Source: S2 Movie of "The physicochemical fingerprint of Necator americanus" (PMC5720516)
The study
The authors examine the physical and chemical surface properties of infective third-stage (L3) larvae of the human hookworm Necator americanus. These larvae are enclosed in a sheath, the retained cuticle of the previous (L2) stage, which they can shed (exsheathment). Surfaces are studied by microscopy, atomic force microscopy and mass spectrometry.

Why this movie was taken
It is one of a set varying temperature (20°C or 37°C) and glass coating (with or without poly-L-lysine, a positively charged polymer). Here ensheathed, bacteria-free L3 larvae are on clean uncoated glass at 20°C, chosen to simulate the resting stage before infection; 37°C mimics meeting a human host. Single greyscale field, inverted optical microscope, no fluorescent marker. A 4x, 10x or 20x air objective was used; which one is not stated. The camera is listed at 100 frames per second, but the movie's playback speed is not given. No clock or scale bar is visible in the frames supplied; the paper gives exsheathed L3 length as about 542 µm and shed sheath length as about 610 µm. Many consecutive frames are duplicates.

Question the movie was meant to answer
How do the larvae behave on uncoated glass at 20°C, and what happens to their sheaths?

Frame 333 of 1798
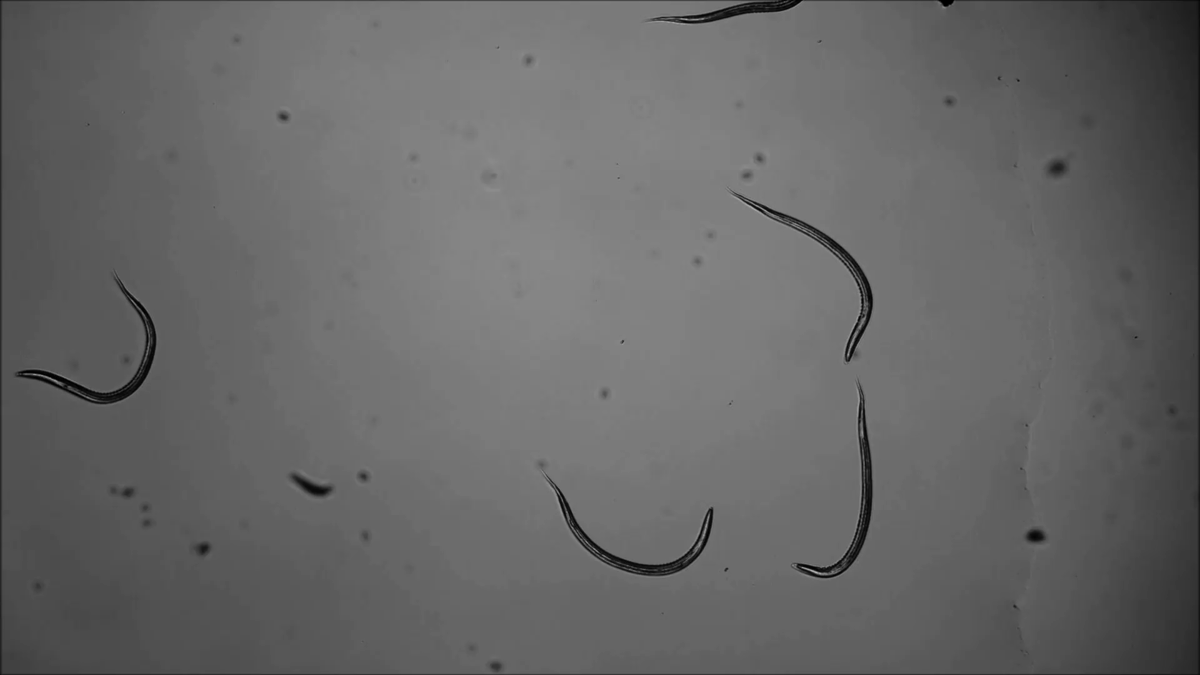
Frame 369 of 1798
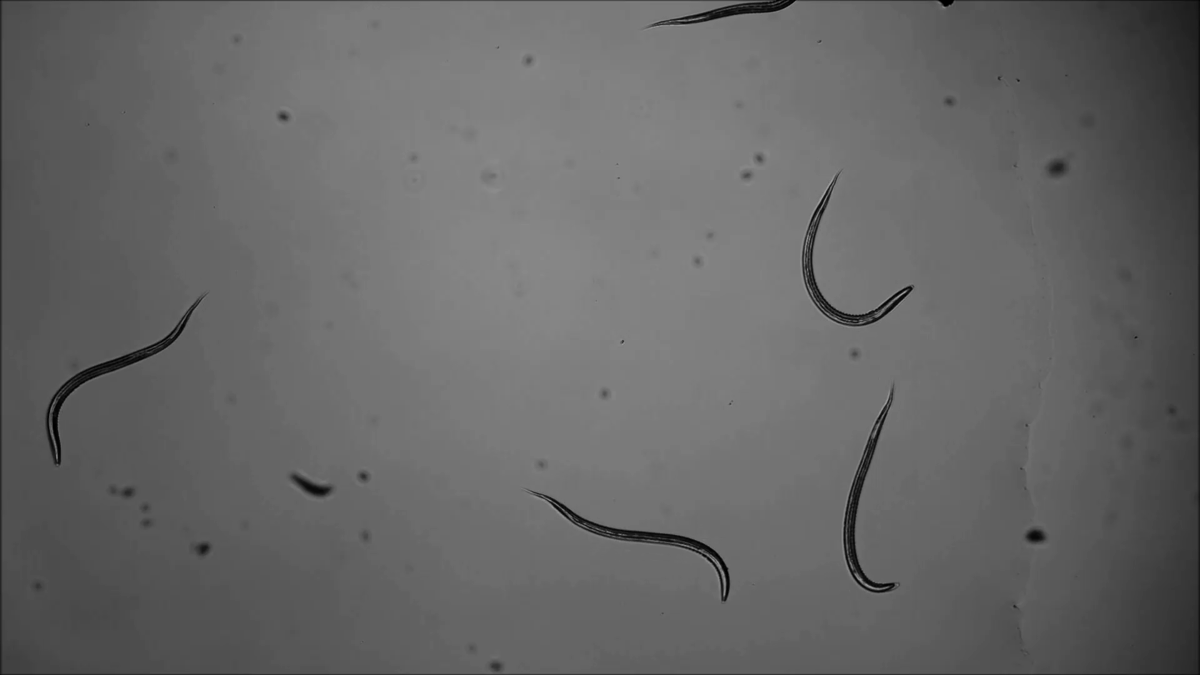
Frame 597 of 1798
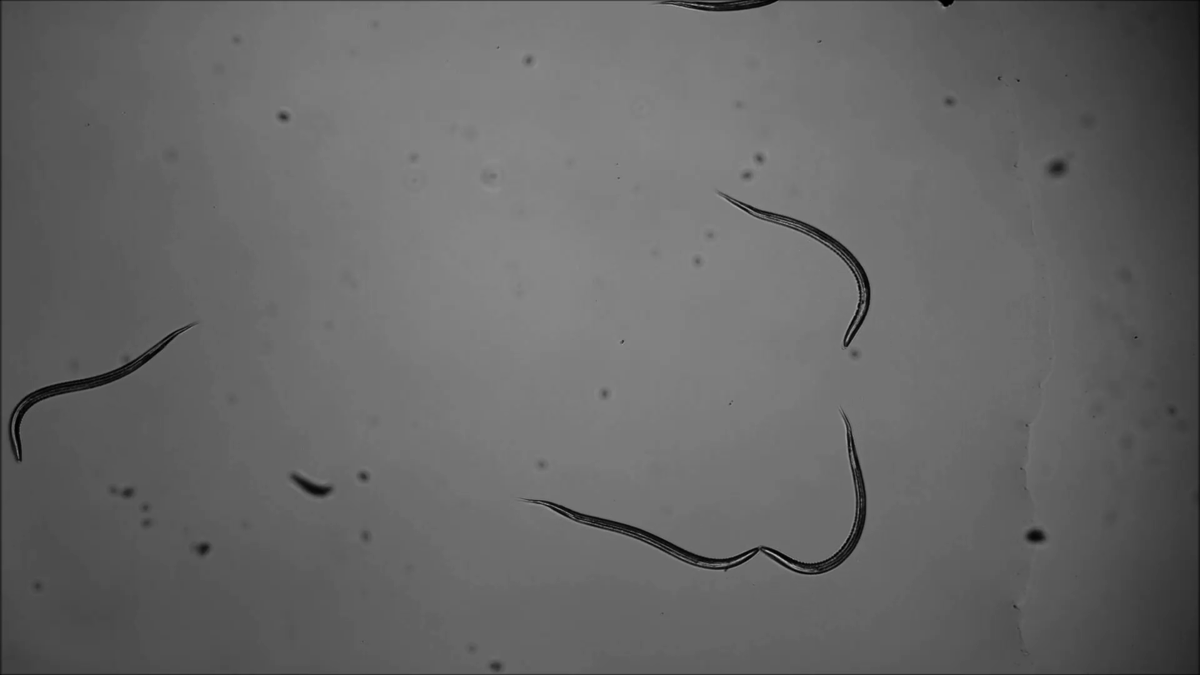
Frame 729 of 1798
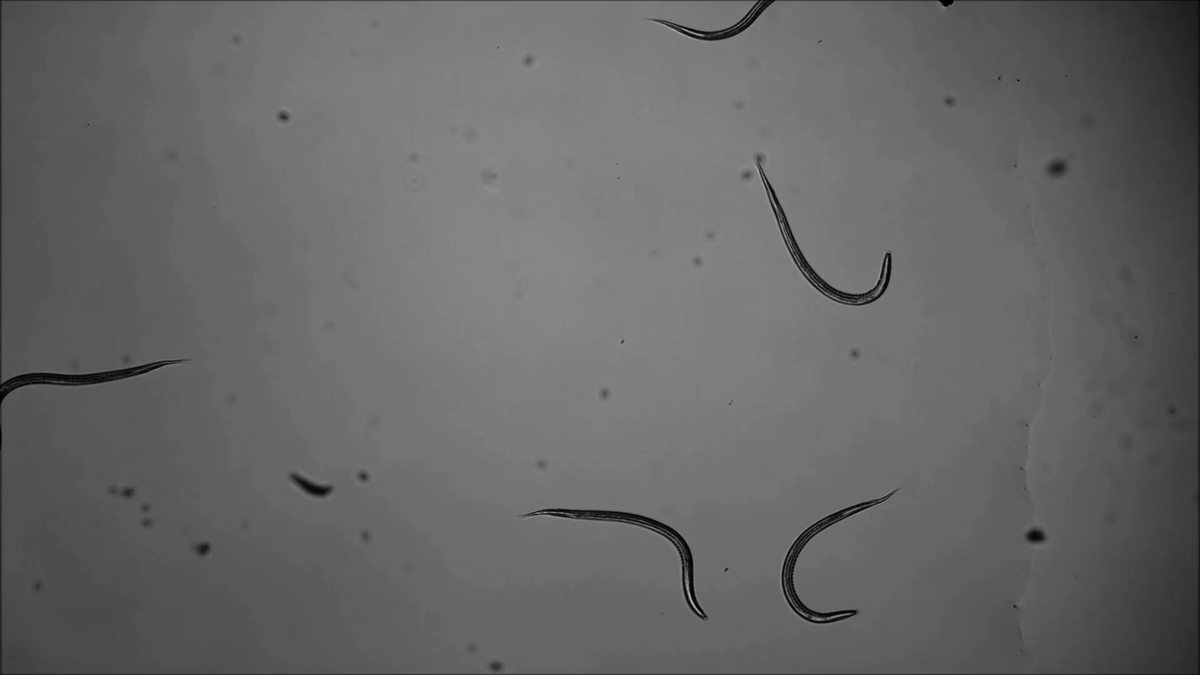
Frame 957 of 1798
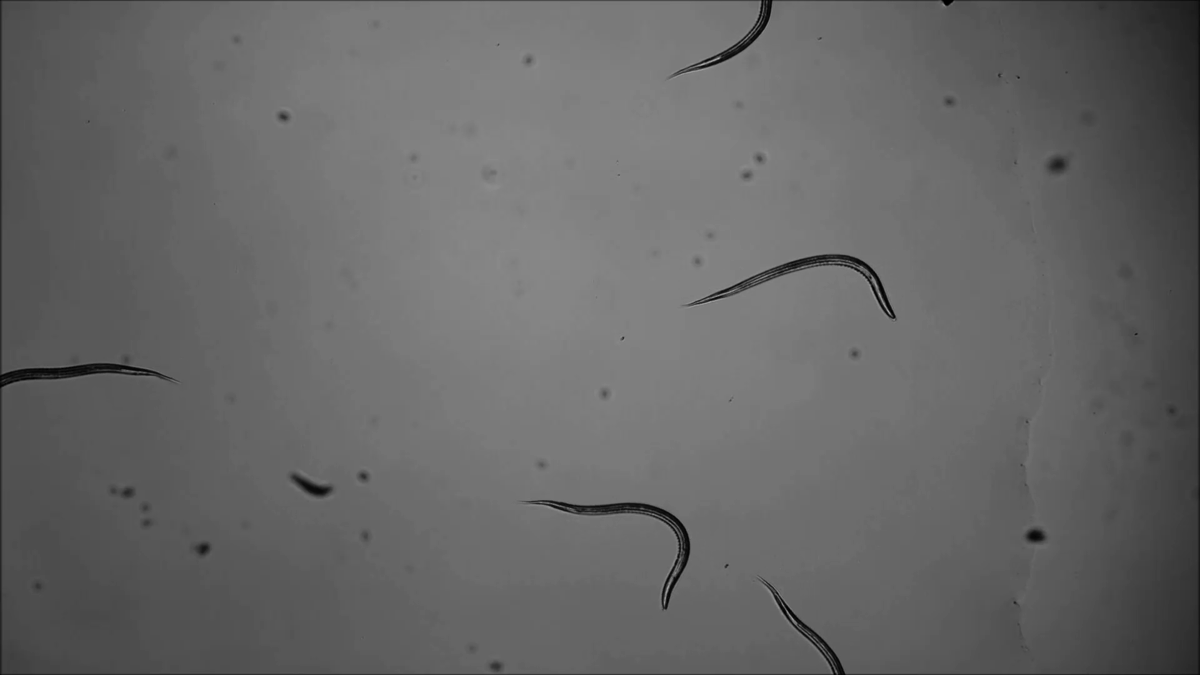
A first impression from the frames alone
Two neighbouring larvae bend with matching sign for many cycles, possible gait synchronisation. Seen: read tail to head, the two larvae have opposite curvature in sampled frames 154, 206 and 257, while the lower right larva is bending mainly at the front. From about frame 308, when its whole body joins in, the dominant bends match in nearly every sampled frame (308, 333, 369, 411, 462, 514, 565, 597, 729, 822, 924, 957, 1027, 1078). Near frames 668-719 the lower right larva seems to lead. Matching is lost by about 1129, before the lower right larva goes quiet. The notes already recorded that its period shortened to the upper larva's pace, but did not compare phase. The lower middle and left larvae do not keep this relation (the lower middle is opposite to the upper at 719, 822 and 873), so a shared disturbance is unlikely. Known: gait synchronisation by contact or flow has been reported for closely spaced swimming nematodes. Inference: repeated near-contact or fluid coupling could entrain the slower animal. Two similar rhythms matching by chance remains a serious alternative, because samples are sparse and this is a single pair.

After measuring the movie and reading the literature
Two hookworm larvae briefly beat in near step
One pair of neighbouring hookworm larvae bent with nearly the same rhythm for about nine cycles, but the match drifted and once almost reversed, did not weaken as they moved apart, and was within what time-shifted records give by chance, so coordination is not shown.

What could not be tested comes first: this is one pair in one movie, and none of the paper's four other movies offers a usable second pair. No mechanism was tested directly.

The first reader saw two hookworm larvae bend the same way in most still frames between 308 and 1078 and asked whether one had entrained the other. I tracked larval midlines through the 600 decoded frames and measured curvature at fixed distances from the tail.

The resemblance is real. The two bend with the same sign in 75% of 257 decoded frames, against 48-60% for the other five pairs, and are within a quarter cycle in 87%. Their mean periods are 88.7 and 84.7 frames. But phase is not held. It moves from a quarter cycle one way near frame 450 to almost opposite near 855, returns, and drifts out again by about 1170. The opposite bending at 838-850 is plain by eye and fell between the sampled frames.

Two rhythms of nearly equal period will look matched for a while. When the lower right record is slid along the upper larva's record, 45% of wrong alignments are as phase-consistent, and 70% when each may choose its best window. Shuffling the observed periods gives offsets as tight with p=0.13. Some tests lean the other way: asking specifically for zero lag, only 7-9% of shifts do as well; the lower right larva's periods tend to correct its offset (p=0.10); and a wider null gives p=0.03. None allows for the window having been picked because it looked matched.

Geometry argues against contact or flow. The gap grew from about a fifth of a body length to a full one with no effect on the mismatch (rho -0.03), while the lower right and lower middle larvae touched without locking.

Simulations show the permutation test would usually catch tight locking but would mostly miss weak coupling. So tight locking is unlikely, and weak coupling is unshown rather than ruled out.

The source paper compares only the rate of sinusoidal movement between temperatures, with no phase or gait data in the text, Fig 1 or the supplement pages seen. Gait synchronization is already known in C. elegans, as cited in PMC8439010; I could not open the original. The best reading is two independent larvae with similar rhythms; the synchrony claim is not supported.

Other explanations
1. Weak or intermittent fluid or contact coupling, about 15%. For: bounded offsets, zero-lag scores at the 7-9% level, hint of phase correction. Against: no distance dependence, near antiphase at 850, touching LR-LM pair unlocked. Not excluded: in simulations the permutation test found coupling 0.3-0.6 (14-frame jitter) in only 17-31% of runs, and 0.9 at the same jitter in 66%; tight locking (0.9, jitter 5-8 frames) was found in 84-97%.
2. Shared disturbance (drift, temperature, vibration), about 3%. Against: LM and left larvae do not follow; the field jump at 957-970 is late.
3. Tracking or display artefact, under 2%. Against: coherent waves along the body, three body positions agree, and they match the images.

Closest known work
PMC8439010 (C. elegans gravitaxis; passages read), the nearest paper opened: it states that gait synchronization in C. elegans can be explained by simple mechanics, citing Yuan, Raizen and Bau, PNAS 2014. Same: undulating nematodes matching gait. Differs: there an established C. elegans effect; here one hookworm pair, end to end, not shown to lock. The 2014 paper itself was not found (searches 15, 20, 26, 31; one guessed id failed); my recollection that it needs close crowding and steric contact is an unchecked lead.
PMC6379388 (C. elegans dynamical networks; passages read): alignment of crawling worms in bundles; passages found do not mention gait phase.
PMC7202895 and PMC6522220 (C. elegans swarming and aggregation; abstracts only): collective movement.
Searches on hookworm gait and Turbatrix waves returned nothing relevant. What is left as new: nothing shown.

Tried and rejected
Time-shift, time-reversal, period-permutation and independent-resampling nulls; zero-lag same-sign and mean-cosine tests, and a window-selection correction; all six pairs; restoring-force test, p=0.10; distance dependence, none; simulated coupled oscillators as positive control. Replicate pair in S1: failed, bodies overlap. Could not be run: varied distance across many pairs, isolated-animal rhythm.

